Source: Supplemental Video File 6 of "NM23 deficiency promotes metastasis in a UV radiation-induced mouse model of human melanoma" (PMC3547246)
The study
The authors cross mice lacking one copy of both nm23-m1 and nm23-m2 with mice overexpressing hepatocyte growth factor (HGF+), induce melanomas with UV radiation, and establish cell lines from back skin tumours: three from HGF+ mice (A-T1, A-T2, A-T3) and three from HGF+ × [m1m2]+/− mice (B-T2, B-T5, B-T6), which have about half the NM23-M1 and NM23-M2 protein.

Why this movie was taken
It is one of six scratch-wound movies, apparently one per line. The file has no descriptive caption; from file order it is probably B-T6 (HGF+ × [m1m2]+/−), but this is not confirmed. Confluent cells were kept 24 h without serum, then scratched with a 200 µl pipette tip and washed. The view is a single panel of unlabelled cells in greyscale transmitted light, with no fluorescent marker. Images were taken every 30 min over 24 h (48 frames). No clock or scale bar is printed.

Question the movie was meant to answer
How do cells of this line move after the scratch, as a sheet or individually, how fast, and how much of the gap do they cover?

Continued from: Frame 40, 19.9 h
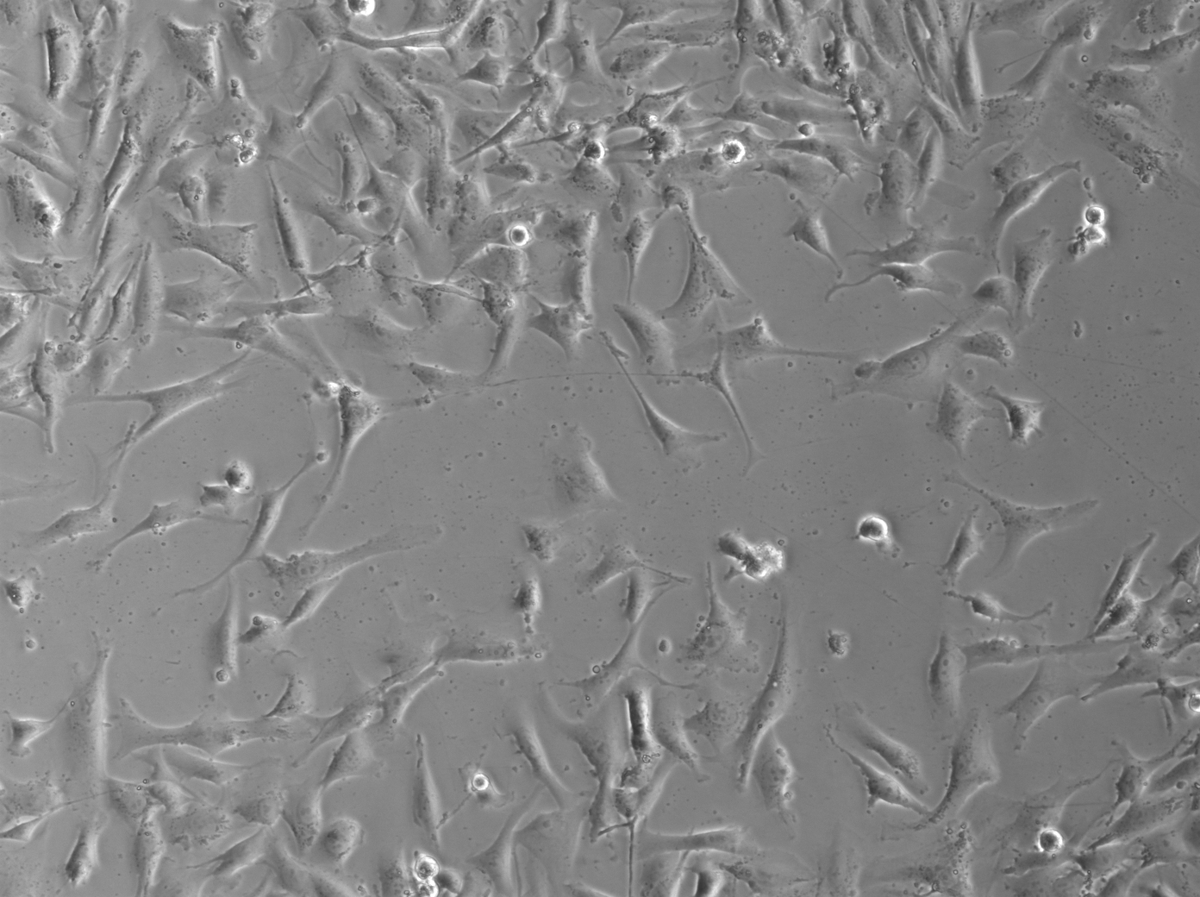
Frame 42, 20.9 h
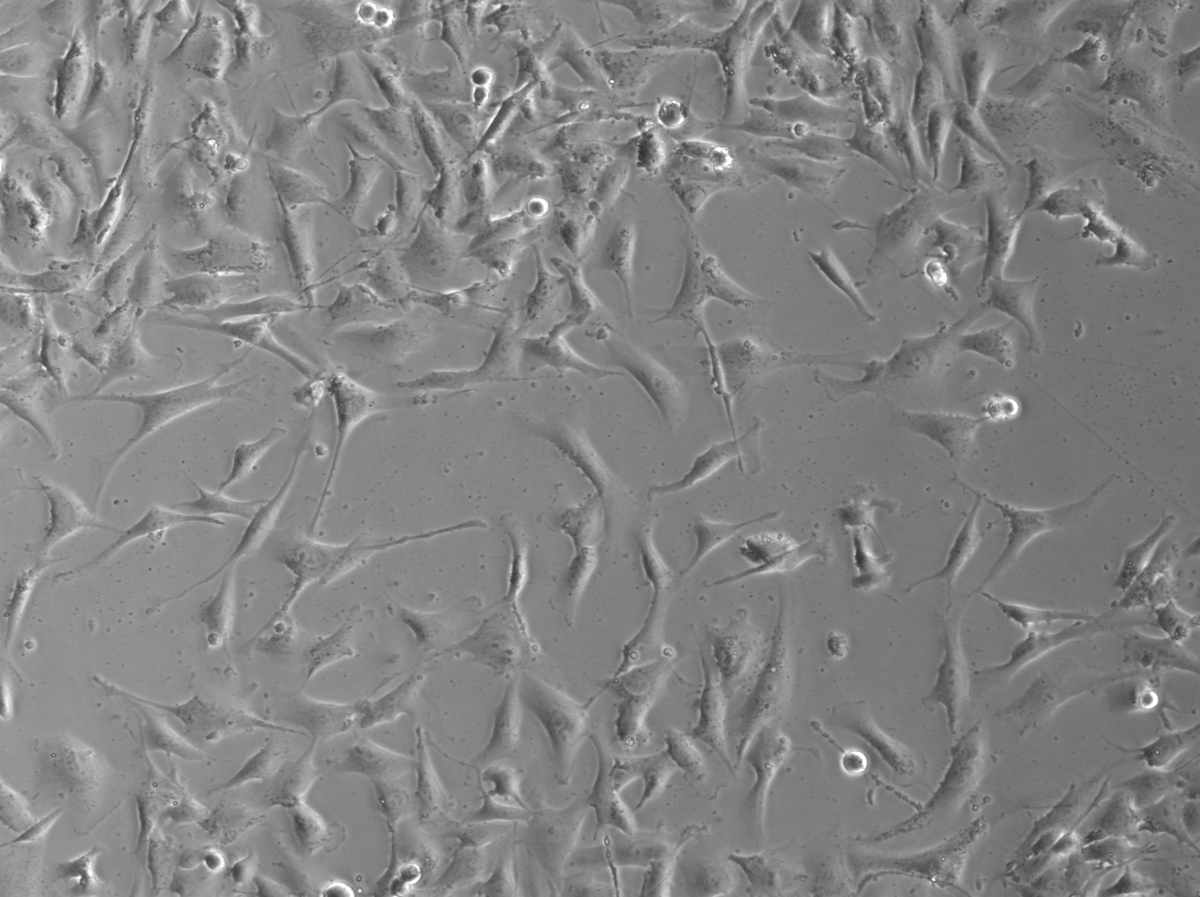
The melanoma cells are still dividing in number, so the earlier burst looks more like continuing, loosely synchronised cycling. In the gap, a round cell became lobed by 20.4 h and is now two spreading daughters joined by a narrow strand. A sparse-end cell rounded, then became a pair, as did one in the main layer. An opposite-margin spindle has just rounded, leaving beaded retraction fibres anchored at both former poles.

The formerly lumpy cell is now well spread, but a passing neighbour still confuses its daughter count. The sparse-end lobes also re-adhered. From the lobes beside the granular clump, a triangular cell has spread away while another cell stays with the clump, so division is likely and the clump is probably attached debris or granular material.

The spindle with the long tail released it abruptly by 20.4 h, became compact, then respread roughly along the margin. The far stretch of the tailed cell's arm is no longer traceable, so it probably detached or broke under tension. The isolated spindle elongated toward the opposite margin and now touches an advancing cell, narrowing the central gap, but no sheet has formed.

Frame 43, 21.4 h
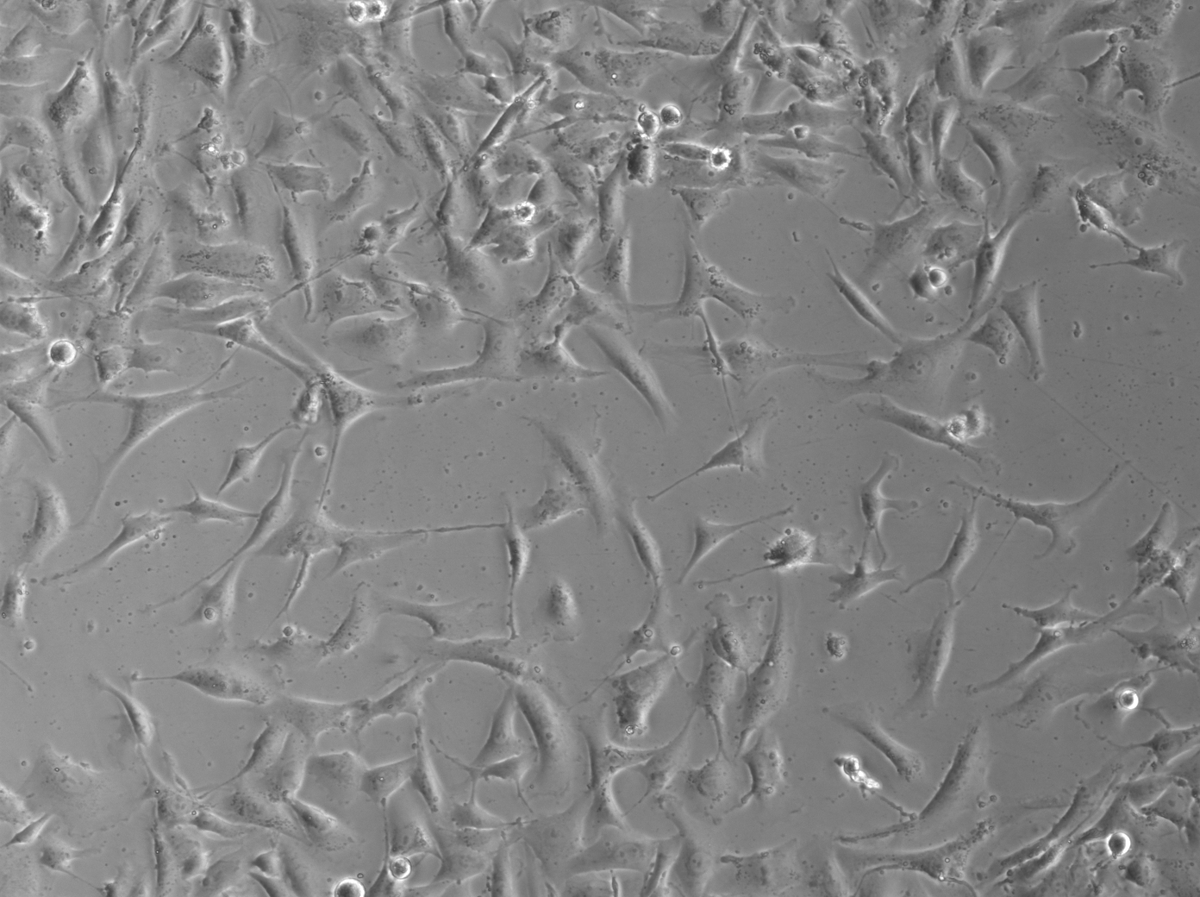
The melanoma cells are converting new divisions into separate migrants while contacts in the gap keep breaking. The two gap daughters have moved apart and spread with several thin processes, still nearly touching at their tips, so adhesion and protrusion have resumed before either has a clear direction. In the main layer, one round cell is now an apparent pair, and another cell near the margin has just rounded.

The opposite-margin cell with beaded retraction fibres has become bright, irregular lobes along the remaining fibre. Cytokinesis with blebbing is plausible, but death is not excluded.

The isolated spindle still lies close to the tip of the slender opposite spindle it touched. Next to it, two cells that lay against each other have separated: one now spreads beside the isolated spindle, while the other is a compact oval left closer to the opposite margin. Nearby, a spindle became triangular, with a broad end toward the main margin and a long tail behind, so its protrusion points back across the gap. A long arm elsewhere lengthened until it reached a neighbour. Central gap closure barely changed.

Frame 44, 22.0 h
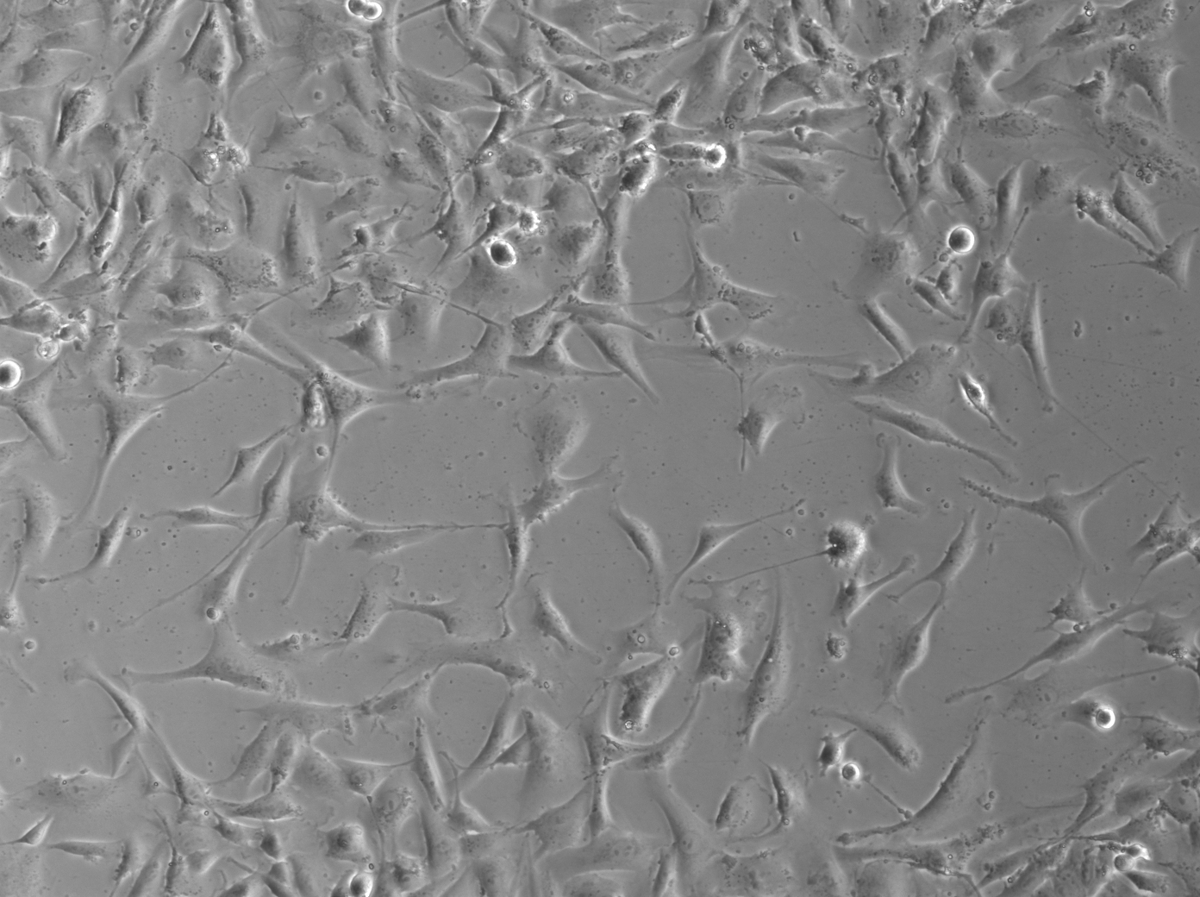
The melanoma cells are still alternating division with repolarisation, and rear release now moves some of them away from closure. The triangular cell let go of its long tail, keeping only a short stub, and spread a broad lamella back to the main margin's processes. The isolated spindle likewise shortened and flattened towards that margin, while the neighbour beside it grew separate arms. This fits actin-driven spreading at one pole with adhesion loss and myosin contraction at the other. Farther along, a granular gap cell moved forward behind a rounded, ruffled front, trailing a long fibre still anchored behind it.

Among the beaded retraction fibres, the lobes have resolved into a small pointed cell and a round one, so division now looks more likely than death. The gap daughters have lost their tip contact and polarised apart, and the compact oval has respread into a spindle. The rounded cell near the main margin is now irregular lobes, division or blebbing unresolved; other cells there have newly rounded. The central gap stays open.

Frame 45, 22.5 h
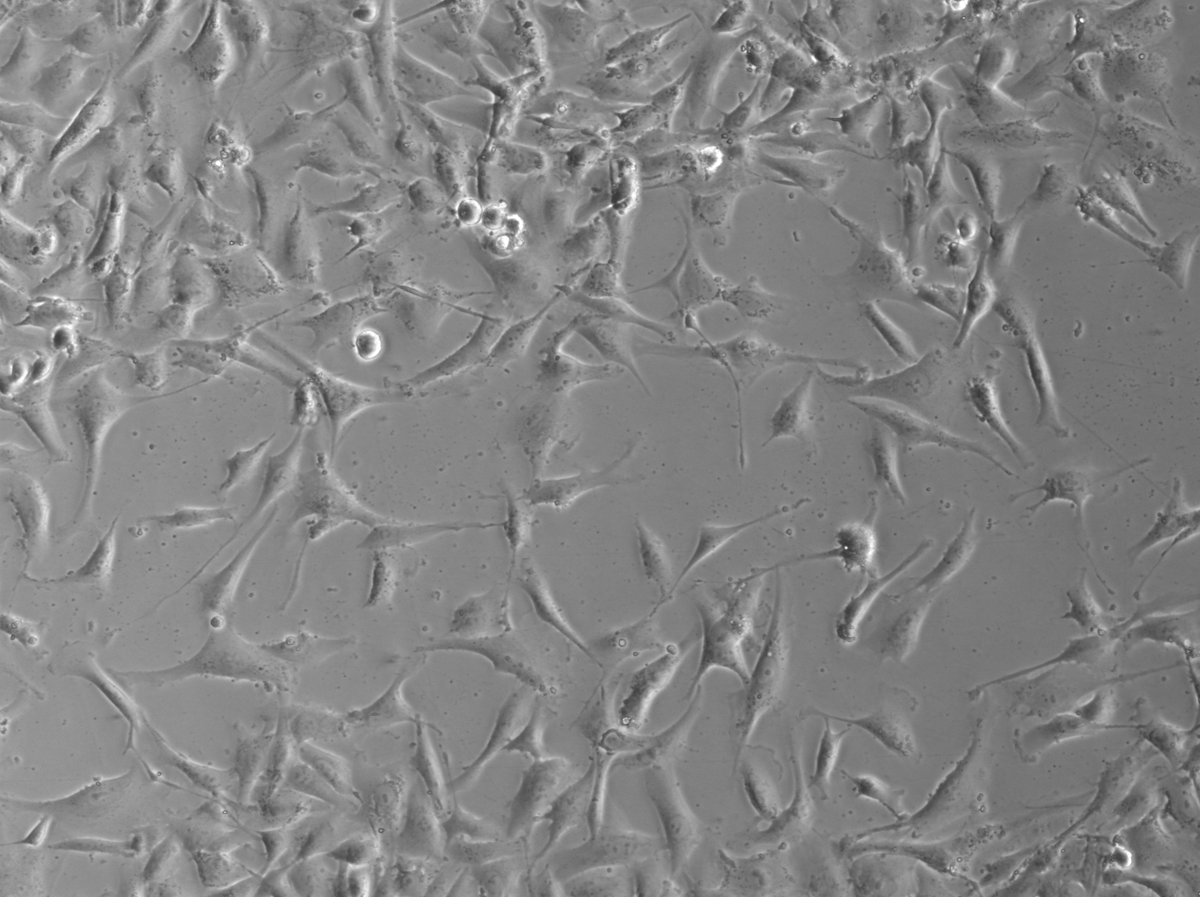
The melanoma cells are still entering and leaving mitosis, and the fibre-linked division is now much better supported: the small cell and its round partner at the opposite margin have both respread into separate pointed cells. Just behind the main margin, a flat triangular cell rounded within this half hour, probably losing adhesions as its cortex tightened before mitosis. Nearby, the irregular lobes and the round cell have become a cluster of four bright bodies, which fits two neighbouring divisions, though blebbing could produce some of them. A round cell near the sparse end is now an apparent pair.

Among the migrants, a broad, many-armed gap cell drew in its body and one arm but kept thin fibres anchored, so contraction outpaced adhesion release; early mitotic rounding is possible. The granular cell's trailing fibre thickened near the body while its front barely advanced. A compact cell slid off a main-margin process, but net closure barely changed and the central gap remains open.

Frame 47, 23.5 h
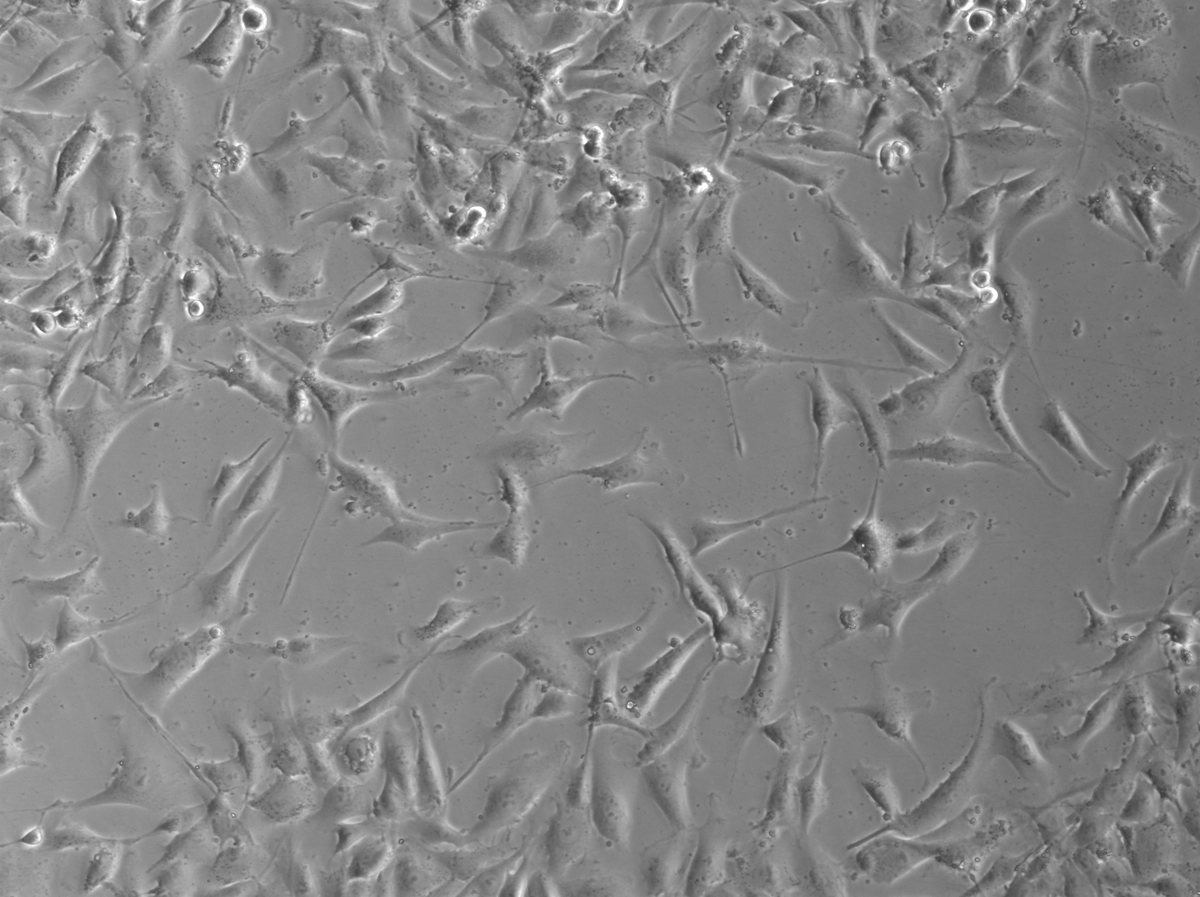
The melanoma cells are getting through mitosis quickly and re-adhering. The triangular cell that had just rounded behind the main margin is now apparently two slender daughters side by side, already partly respread by 23.0 h. The bright cluster has shrunk to one pair while the rest flattened, so two divisions now look likelier than blebbing. Other layer cells rounded by 23.0 h; one has become two lobes, but another is unequal pieces, fate unresolved.

The many-armed gap cell was not entering mitosis: it became a spindle trailing a long tail and moved along the gap, so its earlier contraction was repolarisation. The granular cell stayed nearly in place, its fibre still anchored. Near the centre, a long spindle pulled in its end toward the opposite margin and became compact, withdrawing from closure. At the opposite front, a spread cell contracted into a thick, ruffled body against a spindle, perhaps a contact response or early rounding. The gap narrowed little and no sheet formed.

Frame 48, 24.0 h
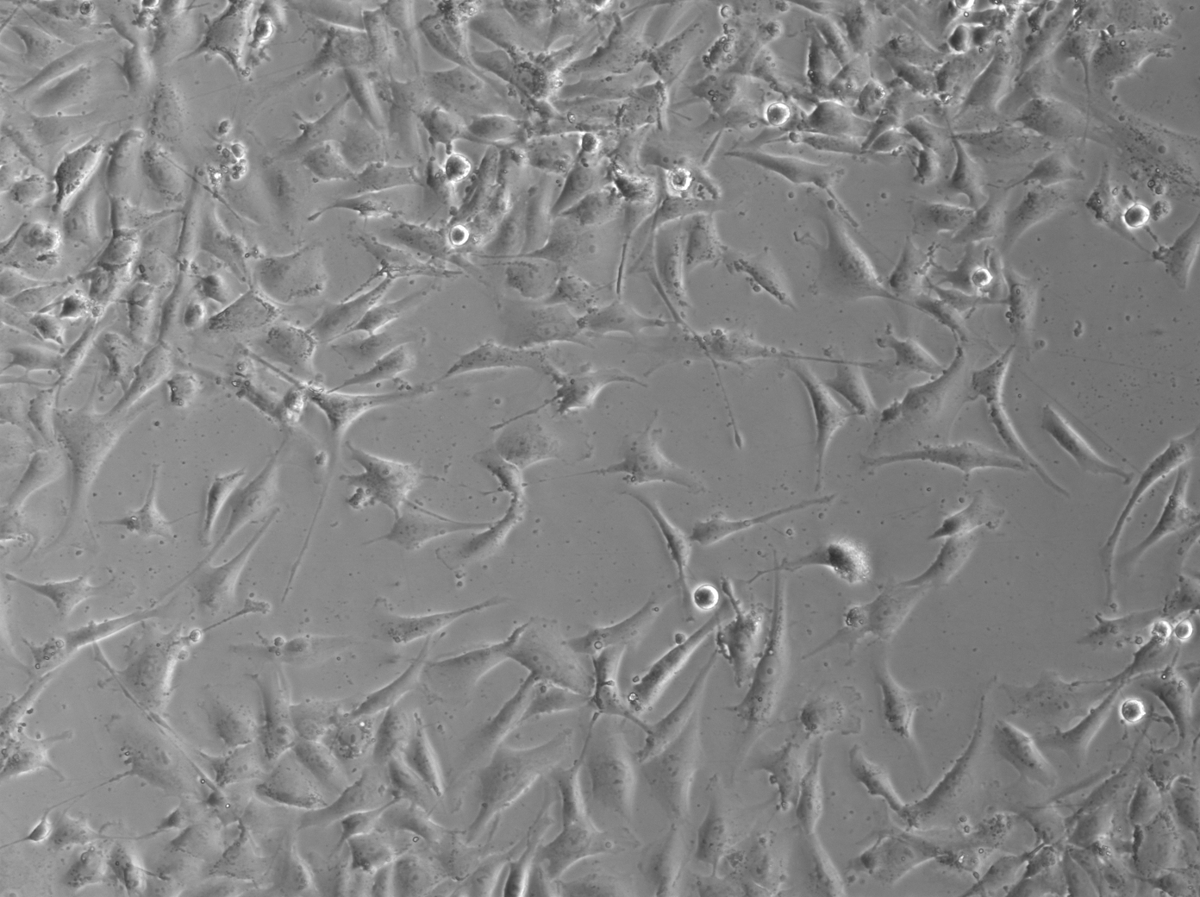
The melanoma cells end the 24 h still cycling and crawling singly, with no cohesive front. At the opposite margin, the thick, ruffled body has resolved into a spiky, spread cell and a bright round one at the neighbouring spindle's tip. It may have been overlapping cells, so I cannot assign it to contact response or mitosis. The granular gap cell nearby withdrew one long arm, kept the other with its anchored fibre, and became domed, either strong contraction or early mitotic rounding. The former many-armed cell crawled on behind a broadened lamella, its tail still stretched.

Cells have newly rounded in the main layer, at the sparse end and at the opposite margin, where an apparent pair also appears. Other round cells have flattened, so proliferation continues.

Overall, lone cells and their daughters came to cover roughly half of the initially bare area, but frequent reversals, slow rear release and weak cohesion left open areas. From this movie alone, without a scale, neither absolute speed nor a NM23 effect can be judged.

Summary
These melanoma cells fill the gap as loosely connected individuals. Each probably cycles through actin-driven protrusion, adhesion and myosin-driven rear retraction. At 0.0 h the wound was almost bare. Edge cells polarised within the first 0.5 h of imaging, and by 3.6 h spindle-shaped cells were leaving the layer. Division began early: an edge cell rounded at 3.1 h and was a pair by 3.6 h. Later pairs respread and crawled, so division added migrants, even inside the gap (12.3–13.8 h). Progress was uneven: cells stretched along the margin, turned back, or stayed tethered by slow-releasing tails, as in the long-armed cell followed from 6.6 h. Two sisters born in the gap separated by 13.3 h but shared one outline from 15.8 h. Single processes touched across the gap from about 15.8 h, but two of these contacts were lost by 17.9 h. Many cells rounded and divided between about 18.4 and 21.4 h, and their daughters soon resumed crawling. By 20.9 h individuals from both sides intermingled in the narrowed gap. At 24.0 h cells covered roughly half of it, open patches remained and cycling continued.

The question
The movie answers this partly. The mode is clear: cells move individually, with brief touching pairs and weak cohesion, never as a continuous sheet (10.2, 15.8, 20.9 and 24.0 h). Coverage is substantial but incomplete: outlining cells by their texture, about 13% of the initially bare area was covered by 6.6 h, 26% by 12.8 h, 43% by 18.9 h and 56% by 24.0 h, without a plateau. These are approximate, since thin lamellae are undercounted. Speed is answered only relatively: cells polarise within 0.5 h and can repolarise within about an hour, but reversals make net advance slower than local activity. Without a scale, absolute speed is unavailable. Division also contributes to coverage, so closure is not pure migration. Among the companion movies examined, the first barely closed, the fourth kept a broad opening and the fifth nearly filled, so closure varies widely. Because line identity is unconfirmed, no NM23 effect can be settled here.

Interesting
First, many cells divided after serum withdrawal. A partial count of smooth round cells rose to 7–12 per frame at 18.4–21.4 h, against 1–6 at 5.6–17.9 h, after an earlier rise at 4.6–5.1 h among far fewer cells. This could mean serum-independent cycling, perhaps through HGF-Met, with partial synchrony, although growing cell number explains some of the rise. I am confident of division, but unsure of synchrony or cause. EdU or FUCCI tracking with and without Met inhibition would test it; blocking proliferation would separate its share of closure.

Second, rear adhesions often outlast protrusion, leaving taut tails or beaded fibres (15.8, 20.9 h). Slow adhesion turnover may limit net travel. The persistence is clear, the mechanism a guess. Paxillin-GFP imaging, traction microscopy, and calpain, FAK or myosin II perturbation would test it.

Third, contacts have mixed outcomes: some cells collapse and re-aim (10.2–11.2 h), while a touching pair advanced together (13.8 h). In prostate cancer cells, EphA receptors drive repulsion through Vav2 and RhoA (PMC4058079); in neural crest, collision disassembles cell-matrix adhesions at the contact (PMC5988567). Either could act here. I am moderately sure of contact inhibition, because cells also reverse without contact. Scoring collisions against contact-free turns, with cadherin or Eph perturbation, would test it.

